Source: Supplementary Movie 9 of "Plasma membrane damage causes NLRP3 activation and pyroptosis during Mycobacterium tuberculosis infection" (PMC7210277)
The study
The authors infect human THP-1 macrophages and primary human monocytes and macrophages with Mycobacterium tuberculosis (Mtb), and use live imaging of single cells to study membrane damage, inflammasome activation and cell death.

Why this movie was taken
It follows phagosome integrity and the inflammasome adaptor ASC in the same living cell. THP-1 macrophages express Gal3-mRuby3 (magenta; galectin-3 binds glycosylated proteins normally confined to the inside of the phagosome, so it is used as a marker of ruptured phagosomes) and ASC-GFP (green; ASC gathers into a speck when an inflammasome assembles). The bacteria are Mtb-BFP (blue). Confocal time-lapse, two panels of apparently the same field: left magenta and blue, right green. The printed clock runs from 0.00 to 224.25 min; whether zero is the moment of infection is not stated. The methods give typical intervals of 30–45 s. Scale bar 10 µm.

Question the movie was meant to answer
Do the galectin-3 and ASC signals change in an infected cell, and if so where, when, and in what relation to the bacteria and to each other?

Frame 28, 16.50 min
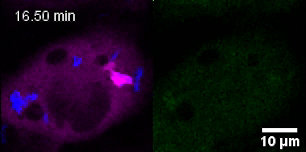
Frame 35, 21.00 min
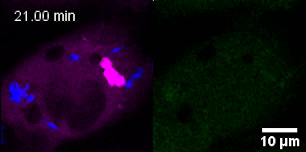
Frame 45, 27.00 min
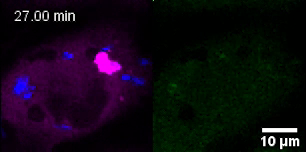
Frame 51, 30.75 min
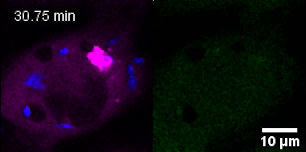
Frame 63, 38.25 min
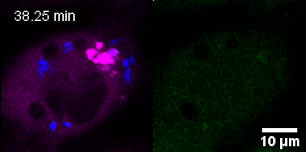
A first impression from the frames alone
One macrophage tolerates an abrupt, Gal3-rich rupture for about three hours, then assembles ASC 2-4 min after a second rupture with a weaker-looking coat. Seen: the first bacterial bundle is coated in one step at 13.50-14.25 min with no ASC speck for about 191 min. The end clump is coated at 201.75-202.50 min and a speck is present by 205.50 min. The first coat is display-saturated and accompanied a drop of about a fifth in cytosolic Gal3. The second coat is patchier, shows Mtb signal through it and came with a smaller drop, part of which may be a focal shift. Galectin-3-accessible membrane, as sampled in one section, therefore does not rank the two events by outcome. Inference: the deciding variable may be something galectin-3 does not report, such as speed of ion loss, repair, how tightly the bacteria touch the plasma membrane, or cumulative exhaustion of repair or slow priming by the first event. A shared upstream event, such as plasma membrane damage, could also cause both the second rupture and the speck. This is a within-cell control that between-cell comparisons lack.

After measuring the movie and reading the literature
First phagosome rupture tolerated, second followed by inflammasome
In one filmed macrophage, a first rupture of a tuberculosis-containing compartment passed without inflammasome assembly for about three hours and a second was followed by it within four minutes, a sequence the paper already prints as a figure.

What is missing comes first. Nothing in this movie reports plasma-membrane damage, ion loss or repair, so no cause can be tested in this cell. The full sequence is seen in 1 of 3 filmed cells carrying both reporters.

The timing is right. Galectin-3 appears beside the edge bacteria between 13.50 and 14.25 min and no speck follows for about 191 min. The large clump is coated between 201.75 and 202.50 min and a speck is present by 205.50. A hidden earlier speck is unlikely, because diffuse ASC stayed level until after the second coat and then drained as the visible speck formed.

The comparison of coats is weaker than stated. The first was not one step: its area doubled over about eight to ten minutes. The second was nearly complete in its first frame. At six thresholds the second is larger at onset and the first larger at peak, so galectin-3 gives no stable ranking. Saturation understates the first coat, and the cell outline changes by about 5% just as the second appears. I withdraw my earlier claim that the first coat lay off the bacteria: measured within one frame, bacterial signal fills 59% of the first coat and 62% of the second. Distance to the lateral cell edge is similar for both.

Other movies support tolerance, not the close pairing of rupture and speck. In Movie 20 strong coats precede the speck by about 50 min, and galectin-3 area is falling in the last ten minutes before it. In silica Movie 22 a single coat precedes the speck by about 16 min. In both, ALG-2, which marks plasma-membrane damage, appears between coat and speck. Cells in Movies 10 and 11 stay intact for about 50 and 78 min after a coat, without an ASC readout.

The paper already prints the finding. Fig. 4c is this cell, with arrows on both ruptures, described as a typical sequence. It reports a median two hours from galectin-3 to speck, closer timing for ALG-2, no specks after lysosomal photodamage and more specks when repair is impaired; calcium rises at ALG-2 but not galectin-3 events. The reader's hidden variable, membrane contact and repair, is the paper's own conclusion.

Seen: two coats, one speck, different growth. Untested: why only the second was followed by ASC. Priming by the first rupture is not excluded but rests on order in one cell. What remains unreported is the difference in coat growth, a small lead from one section of one cell.

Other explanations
1. The second rupture was a faster or larger initial hit. FOR: larger at onset at all six thresholds. AGAINST: the first is larger at peak at all six; focus or shape change at frame 325; a 45 s interval leaves onset phase unknown; my bacterial-overlap evidence is withdrawn. About 25% as a contributor.
2. Cumulative injury, exhausted repair or slow priming by the first event. FOR: order only, plus Gal3-filled round bodies from about 134 min. AGAINST: n = 1; Movie 22 reaches a speck with no second coat seen. About 10%.
3. Shared upstream lesion, or coincidence of the second coat and the speck. FOR: the close coat-speck spacing is seen in 1 of 3 cells only. AGAINST: cytosolic Gal3 is flat before the coat (frames 312-324), though Gal3 would not report ion leak. About 20%.
4. Artefact or hidden earlier speck. AGAINST: ASC depletion control and the same sequence printed in Fig. 4c. Under 5%.
(Contributors may overlap.)

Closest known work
PMC7210277 (source, opened): same cell, same two ruptures and speck, same explanation. Left as new: only the measured slow growth of the first coat against a near-complete second coat, in one cell with a focus caveat. PMC3257557 (opened, passages): ESAT-6-dependent Gal-3 on Mtb phagosomes and NLRP3-dependent THP-1 death; fixed cells, no sequential events. PMC6282207 (opened, passages): ESX-1/ESX-3 effects on ESCRT and GAL3; no ASC. PMC3271072 (search abstract only, not opened): phagosomal rupture linked to host cell death.

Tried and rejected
Withdrawn: first coat mostly off the bacteria, overturned by same-frame blue, 59% against 62%. Rejected: hidden earlier speck; frame-45 green blip; frame-328 ASC drop as early onset; lateral edge distance as a discriminator. Not used: a check whole-panel Gal3 excess before frame 24, which includes non-event pixels. A simple ranking of the first coat as bigger fails, because it reverses between onset and peak. Not testable: total Gal3-accessible membrane, ion loss, repair, contact on the cell underside.

